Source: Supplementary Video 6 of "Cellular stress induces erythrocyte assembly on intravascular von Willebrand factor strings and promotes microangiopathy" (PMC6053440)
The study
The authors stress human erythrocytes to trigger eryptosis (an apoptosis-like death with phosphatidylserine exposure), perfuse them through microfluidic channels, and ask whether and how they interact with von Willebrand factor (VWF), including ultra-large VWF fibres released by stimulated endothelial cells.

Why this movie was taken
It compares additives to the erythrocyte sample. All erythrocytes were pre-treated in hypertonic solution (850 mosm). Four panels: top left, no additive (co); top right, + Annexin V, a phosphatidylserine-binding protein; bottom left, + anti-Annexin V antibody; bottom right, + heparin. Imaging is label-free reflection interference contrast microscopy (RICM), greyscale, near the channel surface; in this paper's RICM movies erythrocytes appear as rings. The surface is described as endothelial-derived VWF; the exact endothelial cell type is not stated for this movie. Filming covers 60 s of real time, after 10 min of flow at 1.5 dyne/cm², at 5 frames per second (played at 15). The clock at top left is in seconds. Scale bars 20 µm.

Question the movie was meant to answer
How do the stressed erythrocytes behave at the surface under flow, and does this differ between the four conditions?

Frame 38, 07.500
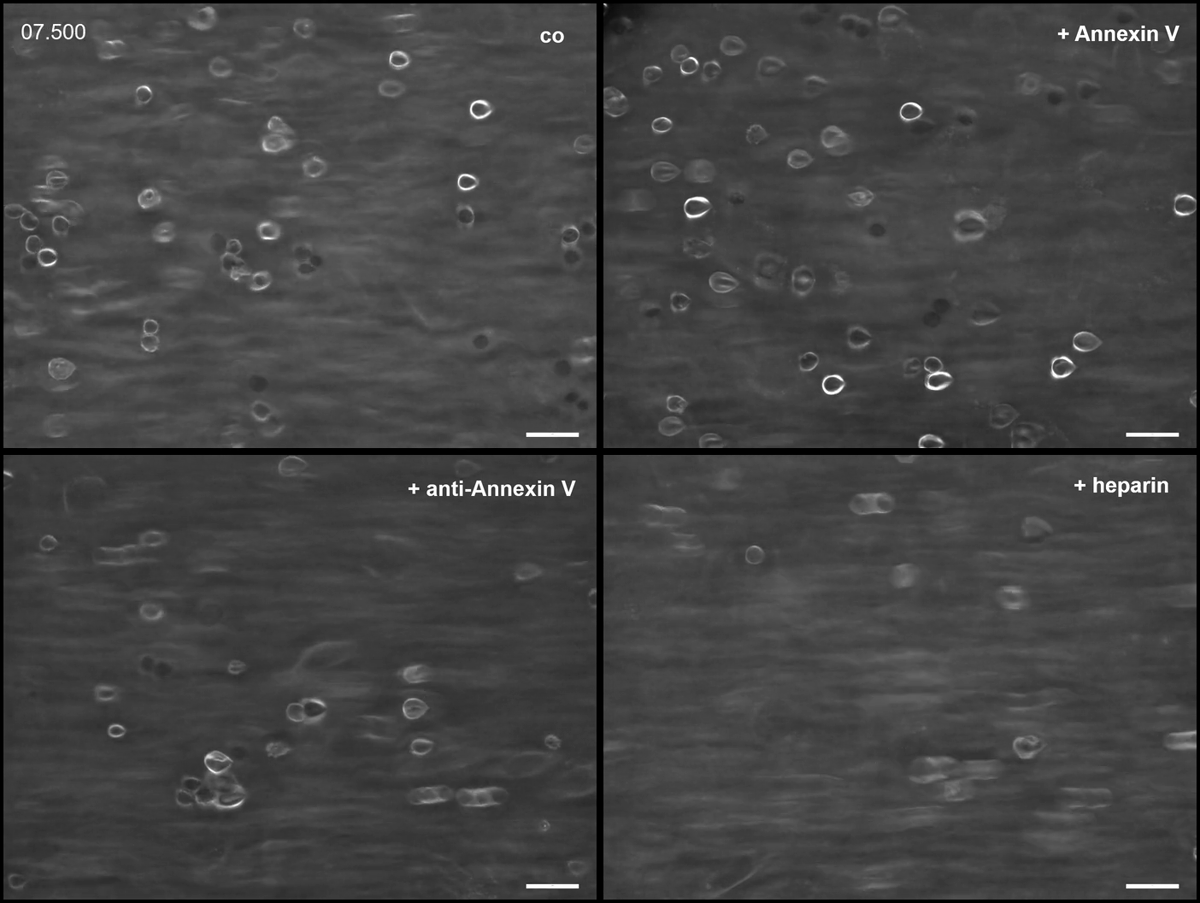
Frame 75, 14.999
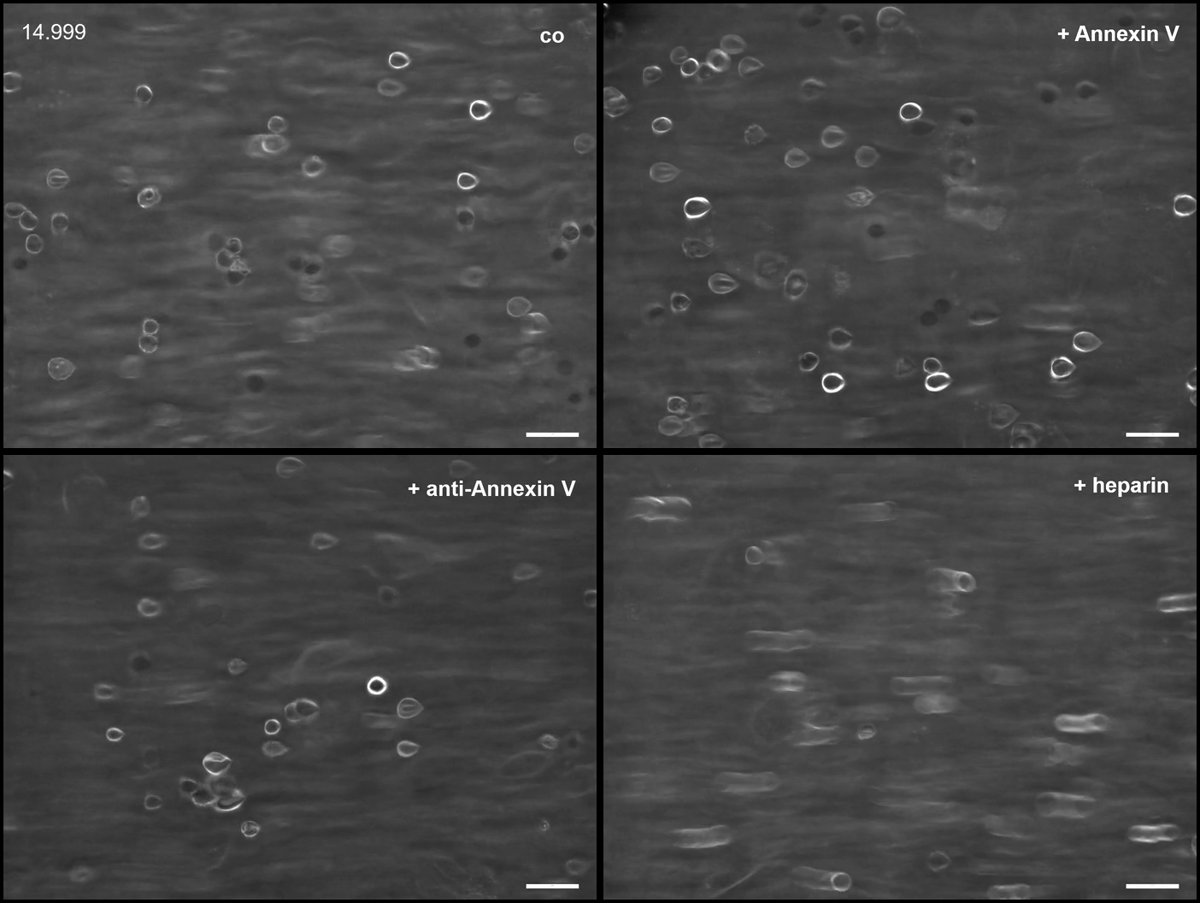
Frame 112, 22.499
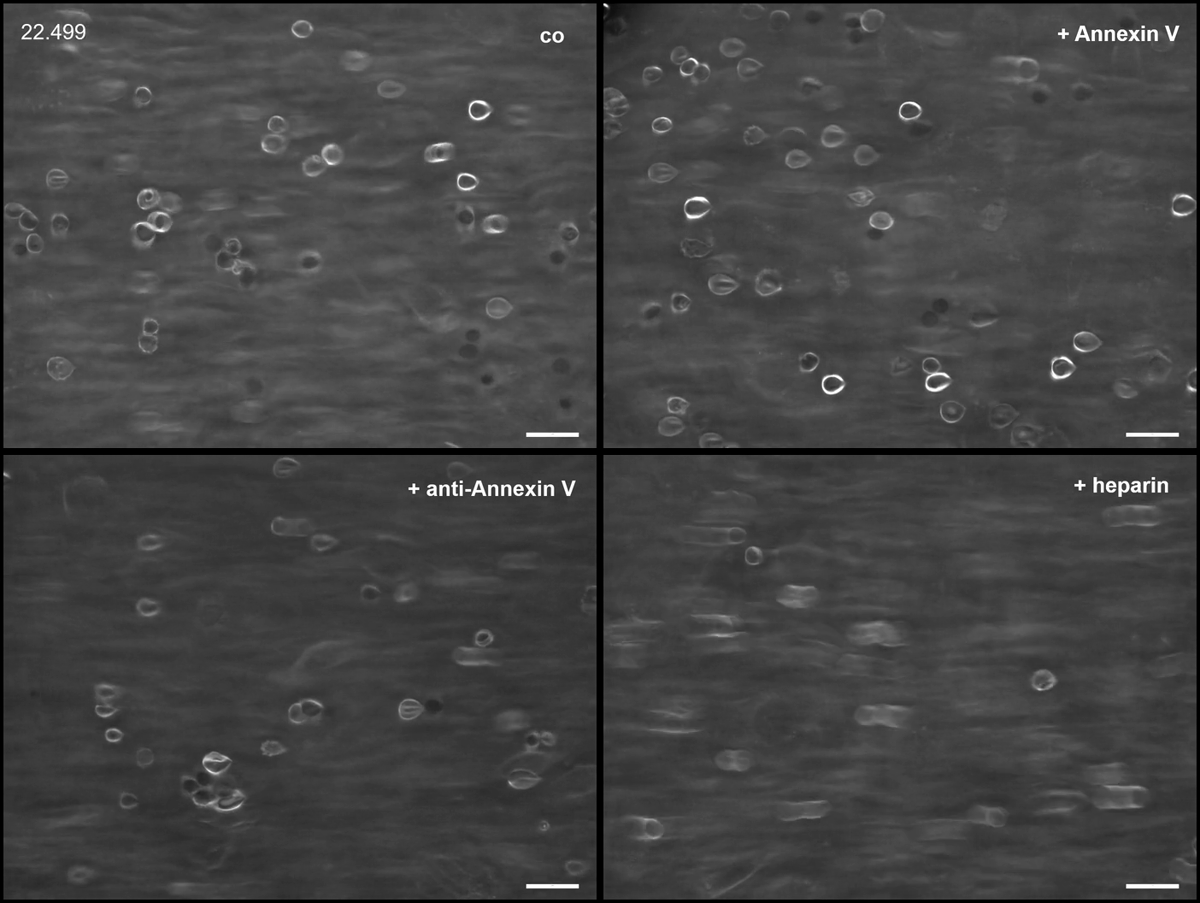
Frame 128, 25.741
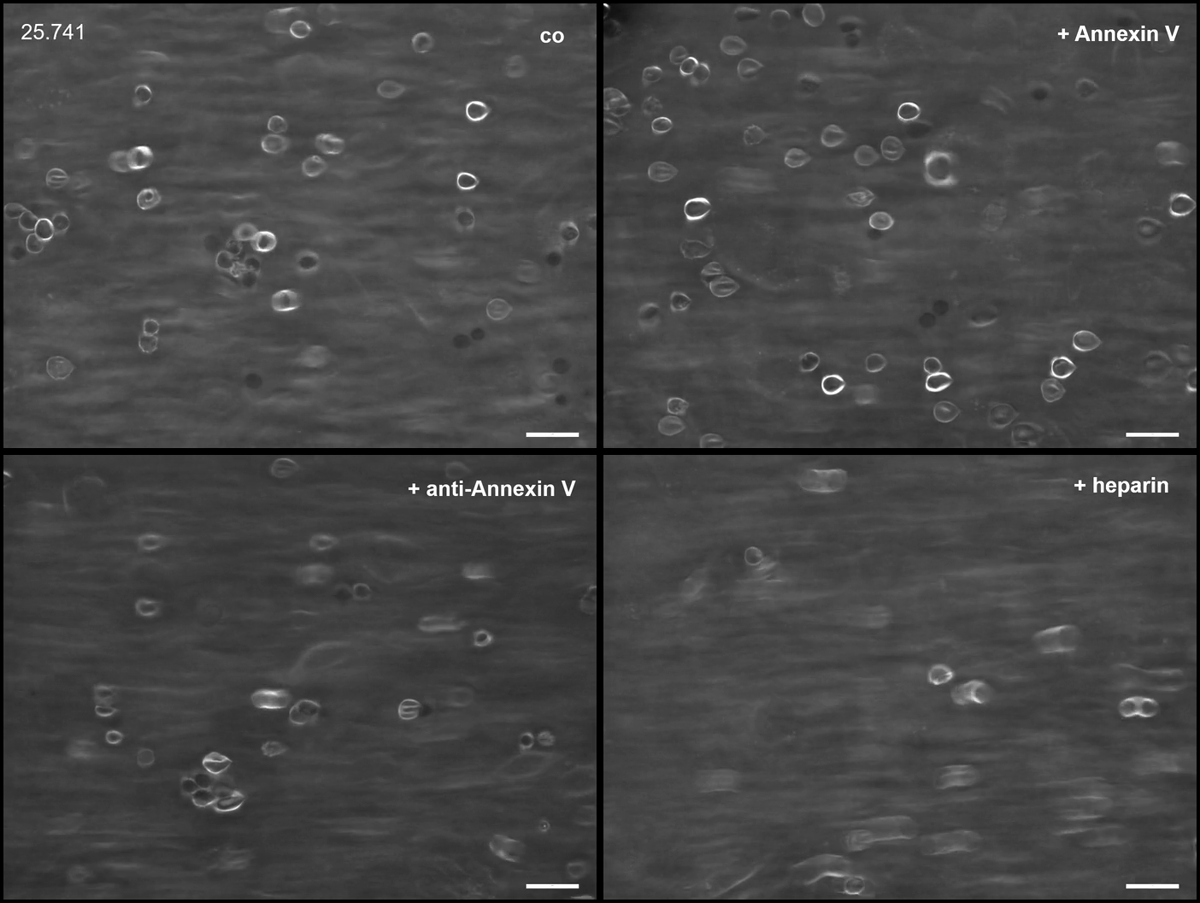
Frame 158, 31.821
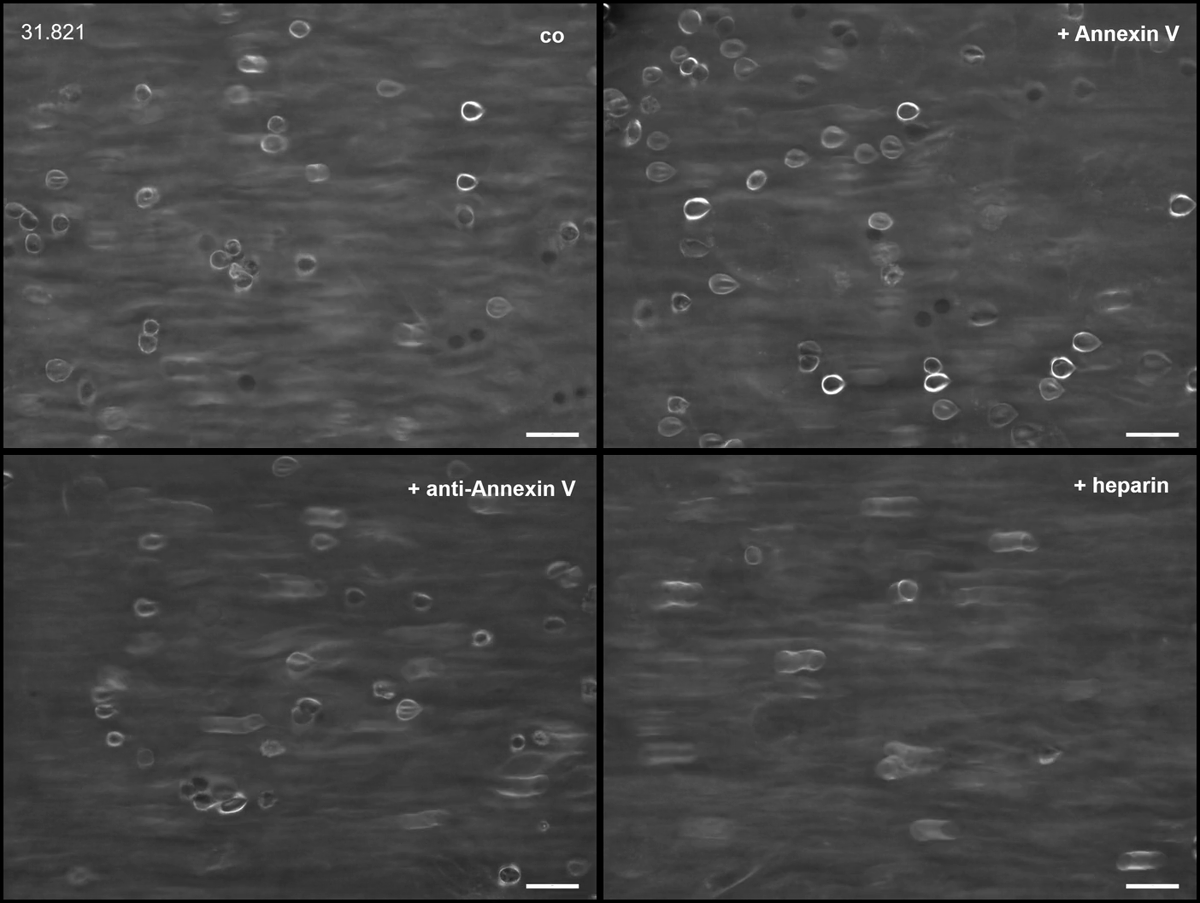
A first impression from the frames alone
Two heparin-resistant spots hold one erythrocyte after another at nearly the same position all minute. In the sampled frames the upper spot is occupied at about 7.5, 8.5, 15.4, 25.5, 29, 46.8, 47.8, 50.7, 56.5 and 60 s, and the lower one at about 1.6, 5.1, 7.5, 10.1, 13.6, 20.5, 31.8-35.9, 49.7 and 56.5 s, usually within a micron or two. Most of the panel catches almost nothing. Inference: adhesion under heparin is not uniformly weaker but is limited to discrete surviving sites, each holding one cell at a time. This predicts that heparin lowers site number more than bond lifetime. The VWF identity of the spots is a guess; surface debris or an endothelial edge could do the same.

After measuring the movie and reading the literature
Two spots repeatedly catch cells despite heparin
In the one heparin field filmed, 24 of 49 detected cell stops in a minute happened at two fixed spots that caught and released one red blood cell after another; what the spots are made of, and whether heparin removes sticky places or shortens holding, cannot be told from this movie.

What cannot be settled comes first. There is one heparin field, no VWF stain, no VWF cutting and no view of the field before heparin, so neither the nature of the spots nor their resistance to heparin is tested. A comparison of holding times between panels also gave no firm answer.

What is seen is clear. Two places in the heparin field catch one erythrocyte after another. Montages show cells arriving, stopping and leaving, with empty surface between them and different cell shapes. Of 49 detected stops of at least 0.8 s, 24 fall at the two spots and 25 elsewhere. In the stricter list, 15 of 47 fall at the upper spot; 5,000 random placements never gave more than five in one place. The upper spot repeats to about a micron, the lower to about two. Extra traffic does not explain it: the upper row carries less moving-cell signal than the median row and the lower about the same. Drift and repeated frames are excluded.

The first reader overstated two points. About half the stops lie elsewhere, about 16-18 of 25 of them real by eye, and two cells sometimes overlap at the upper spot.

Teardrop shapes pointing upstream suggest a point anchor, as in the paper's stained fibres without heparin. A small bright point lies near the lower anchor when it is empty, only a weak one at the upper, and neither stands out strongly from the background. Tips are no tighter than cell centres along the flow. Debris or a cell edge remains possible.

The prediction that heparin lowers site number more than bond lifetime is undecided. Taking all new arrivals, 22% of 48 remain after 2 s under heparin and 42% of 84 in control. Away from long-held cells the figures are 22% of 46 and 28% of 39, with overlapping intervals. The first comparison includes cells docking on resident cells; the second removes the longest-held control cells. Annexin V and antibody cells hold longer in both. What is certain is that long-held cells, about 16 in control, are nearly absent under heparin. Occupied sites in the other panels cannot be counted, and near-wall speed could not be matched.

The paper counts adherent cells per view, about 20 in control and 1 in heparin, and calls binding mainly reversible. Cells on VWF strings, some detaching, are known (PMC5332109). What is left as new is repeated capture at two fixed spots in one field: a new case of a known kind, of modest interest.

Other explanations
1. Non-VWF surface feature (debris, matrix, cell edge) catching cells: about 35%. For: no stain; a small bright point at the lower spot. Against: no large bump at either empty spot; other cells pass without stopping. Cannot be excluded.
2. Preferred flow lane delivering more cells: <5%. Row traffic is 0.43 (upper) and 1.09 (lower) of median.
3. One cell bobbing in focus: <2%. Different shapes, overlaps, empty gaps.
4. Chance clustering: <1%.
5. Docking on a resident cell, as at control (44,223): unlikely, spots are empty between cells.
6. Different near-wall flow between panels affecting panel comparisons: not excluded; the speed measurement failed.

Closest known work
PMC6053440 (opened): nearest. Same: this movie; heparin reduces adhesion; adhesion mainly reversible; cells held at points on VWF fibres without heparin. Different: no repeated capture of different cells at one point.
PMC5332109 (opened at selected passages): calcium-loaded erythrocytes line up on VWF strings on histamine-stimulated HUVECs, some detach, ADAMTS13 or VWF knockdown reduces binding. Different: in passages read, no heparin and no repeated capture at one point.
PMC3656870 (opened at selected passages): membrane tethers as units of monocyte arrest; different cell, receptor and method.
Left as new: successive capture of different stressed erythrocytes at two fixed spots in one heparin field. Eight searches found no such report; they cover open-access titles and abstracts only.

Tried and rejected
Heparin shortens holding versus control: seen in all arrivals (22 vs 42% at 2 s), lost away from long-held cells (22 vs 28%) and reduced on merging fragments (32 vs 40%); withdrawn. With bright, off-edge cells only: heparin 33% (n=21), control 36% (n=11). Holding longer at the two spots: p=0.07, no difference in survival. Tips tighter than centroids: not met along x. Off-spot clustering: none beyond chance. Permissive detection, 208-577 detections of >=3 frames: mostly streaks. Speed comparison: unusable. Reuse sites in other panels: 4 of 5 are split long-held cells. The ring at (150,100) is a permanent object, not the upper spot.

